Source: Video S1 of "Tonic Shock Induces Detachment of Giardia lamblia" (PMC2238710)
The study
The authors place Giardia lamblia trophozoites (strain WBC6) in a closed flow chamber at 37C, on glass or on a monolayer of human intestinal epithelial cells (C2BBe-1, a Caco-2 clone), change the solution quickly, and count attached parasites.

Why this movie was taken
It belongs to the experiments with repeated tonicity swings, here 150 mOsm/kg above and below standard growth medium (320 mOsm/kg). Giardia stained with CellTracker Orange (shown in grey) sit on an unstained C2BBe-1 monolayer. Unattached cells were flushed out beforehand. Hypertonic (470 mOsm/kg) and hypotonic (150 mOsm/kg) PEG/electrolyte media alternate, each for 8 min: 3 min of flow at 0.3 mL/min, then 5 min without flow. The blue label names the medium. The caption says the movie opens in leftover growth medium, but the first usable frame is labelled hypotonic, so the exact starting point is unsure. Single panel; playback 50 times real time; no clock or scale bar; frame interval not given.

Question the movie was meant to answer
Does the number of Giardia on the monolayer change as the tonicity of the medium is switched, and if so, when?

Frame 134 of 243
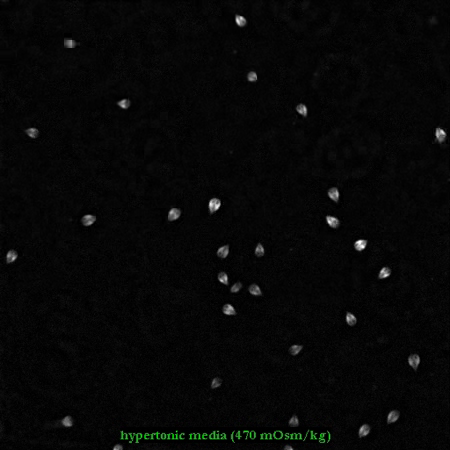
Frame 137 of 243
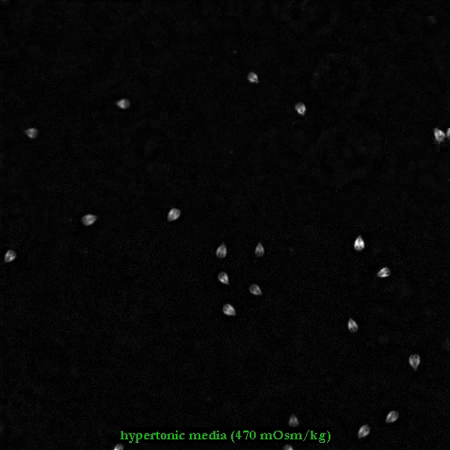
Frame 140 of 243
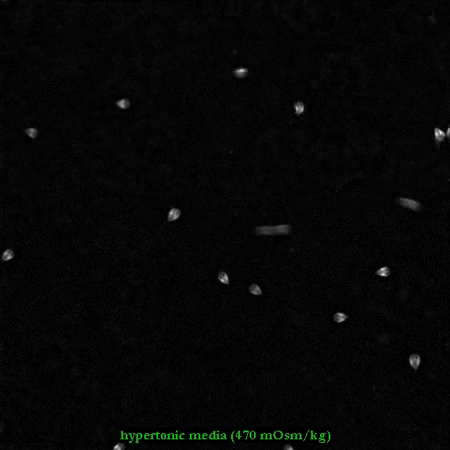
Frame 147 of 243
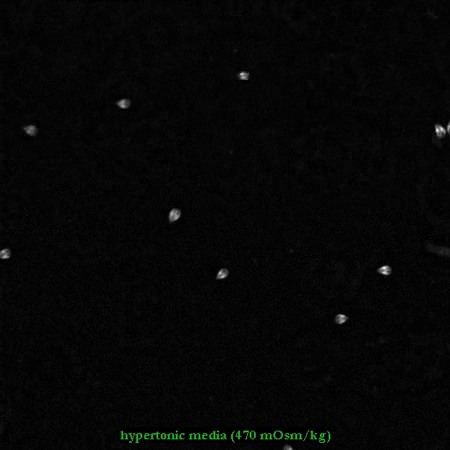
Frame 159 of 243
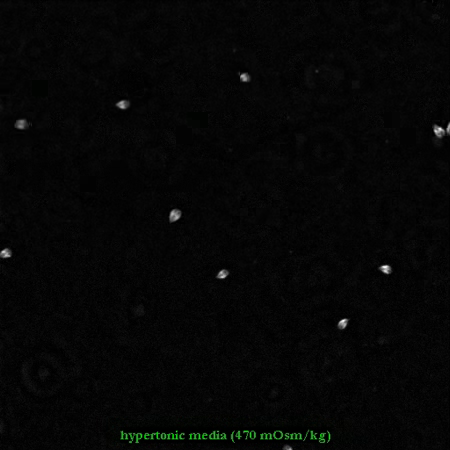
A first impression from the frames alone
Parasites that attached around the hypertonic switch outlast most long-standing residents. Seen: three cells absent from the hypotonic plateau (two at the right edge, one above and left of the central group) appear at about frames 134-137, just as residents begin to leave. All three are among the 11 holders at 147 and among the six at 184, so half of those six are newcomers. By contrast, about 8 of some 31 residents last to 147 and only about 3 to 184. A fourth newcomer, at upper left in 134, is gone by 137. Inference: a disc seal made while the medium is changing may be set for the new osmotic state, or newly regripped cells may already have adapted. Prolonged residence then gives no protection, and the mismatch between old seal and new cell state could be what fails. The numbers are very small, and newcomers were identified partly by their persistence.

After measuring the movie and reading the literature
Late-landing Giardia hold only until next swing
In one movie, three Giardia parasites that landed just as the medium turned salty stayed for about eight minutes, but all three let go at the next change while at least one of 32 earlier residents held to the end, so late landing gave no lasting advantage that this movie can show.

Giardia let go of a gut-cell layer in bursts when the saltiness of the medium changes. The first reader noticed that three parasites which arrived around one change were still there much later, when most older residents had gone, and suggested that a grip made during the change is better matched to the new medium. The tests this needs, survival by attachment time in replicate chambers, cannot be run on one movie with three newcomers.

The arrivals are real. They appear at frames 133, 134 and 135, three to five frames after the label turns hypertonic, at places that were empty just before. The field did not move. All three stay through the hypertonic period, while of 32 tracked residents 8 remained at 147 and 3 at 184, as the reader said.

'Outlast' fails when the rest of the file is used. The reader's frames ended at 184; all three newcomers have gone by 186, shortly after the switch back. One resident is an unbroken track from 105 to 243; a second probably stays from frame 31, but it shifts and changes shape at 138 and could be a replacement. By 187 the count is 0 of 3 newcomers against 1 or 2 of 32 residents: no difference either way.

Inside the window, the contrast depends on choosing arrivals that stayed. Three of three gives p = 0.025; adding the reader's own fourth gives 0.076; adding two other cells seen for one frame gives 0.33. Residents first tracked more recently did no better at the hypertonic switch: 3 of 19 against 5 of 13.

Between bursts almost nothing detaches: 0 of 10 cells at 148-174 and 0 of 4 at 188-223, against 23 of 30 and 8 of 10 in the bursts around the first plateau. Two clear cells that grip after the second hypotonic switch also sit through the plateau and end within about a minute of the next change. Cells can be seen circling and regripping, so newcomers may be relocated residents.

Some evidence points the other way. The three held while neighbours were still leaving, and a cell landing at 230 also held through the last burst to the end of the file, though another left. A grip set to the new medium is therefore not excluded, but cause and mechanism are untested.

The source paper supplies the ordinary explanation: Figure 6 shows steps and plateaus, and Figure 3A shows that cells adapt to their current medium and fail at the next shift. None of its six figures sorts cells by attachment time. I judge the claim a product of selection and a truncated window.

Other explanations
1. A seal made during the change is set to the new medium, or the cell has already adapted (reader's idea). For: 3/3 hold the hypertonic phase and release at the reverse swing, as a new set point predicts; the cell landing at 230 holds too. Against: 3 of 6 arrivals failed at once; plateau cells of any age hold equally; when medium reached the field is not known to within several frames (resident area falls gradually over 130-139). About 15%; not excluded.
2. Chance or clustering: two of the three sit side by side at the edge and may not be independent. Compatible with the best explanation.
3. Field shift or refocus revealing residents: excluded (0 px drift, empty at 131-132).
4. Stuck, dead or unusually sticky cells: against, all three leave at 184-186. About 3%.
5. Newcomers are residents that detached nearby and regripped: plausible for the 134 cell, as three upper-left residents vanish at 133-134; the 133 edge cell appears before any resident in view had clearly left. Identity cannot be settled at 10 s per frame. By the same token the x253,y78 resident may have regripped at 138.

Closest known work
Nearest: PMC2238710 (opened), the source itself. Same: adaptation set point, plateaus, loss at each swing. Different: survival of new arrivals is not analysed. What is left as new is only a count of three newcomers that hold one phase and leave at the next, which its account already predicts.
PMC3150270 (opened, passages): trophozoites skim, seal, detach and reattach within less than a second to several seconds, which supports regripping; no tonicity change or comparison by attachment age in the passages read.
PMC3243723, PMC8986099 and PMC9089883 (not opened; abstract openings only): disc, seal and flange structure.

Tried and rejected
Field shift (0 px drift). Counting only persistent newcomers (one-frame arrivals added). Older residents as a graded test of attachment age: no significant trend. A pooled newcomers-v-veterans table over several swings (21/24 v 14/23 lost, p = 0.049) was discarded because the same veterans are counted repeatedly. Timing medium arrival from cell shrinkage: too gradual and noisy. My first wording, that two residents surely reach the end, was narrowed to one unbroken track plus one linked track after frame-by-frame inspection. Tracks under the text label and on the bottom edge are unreliable.

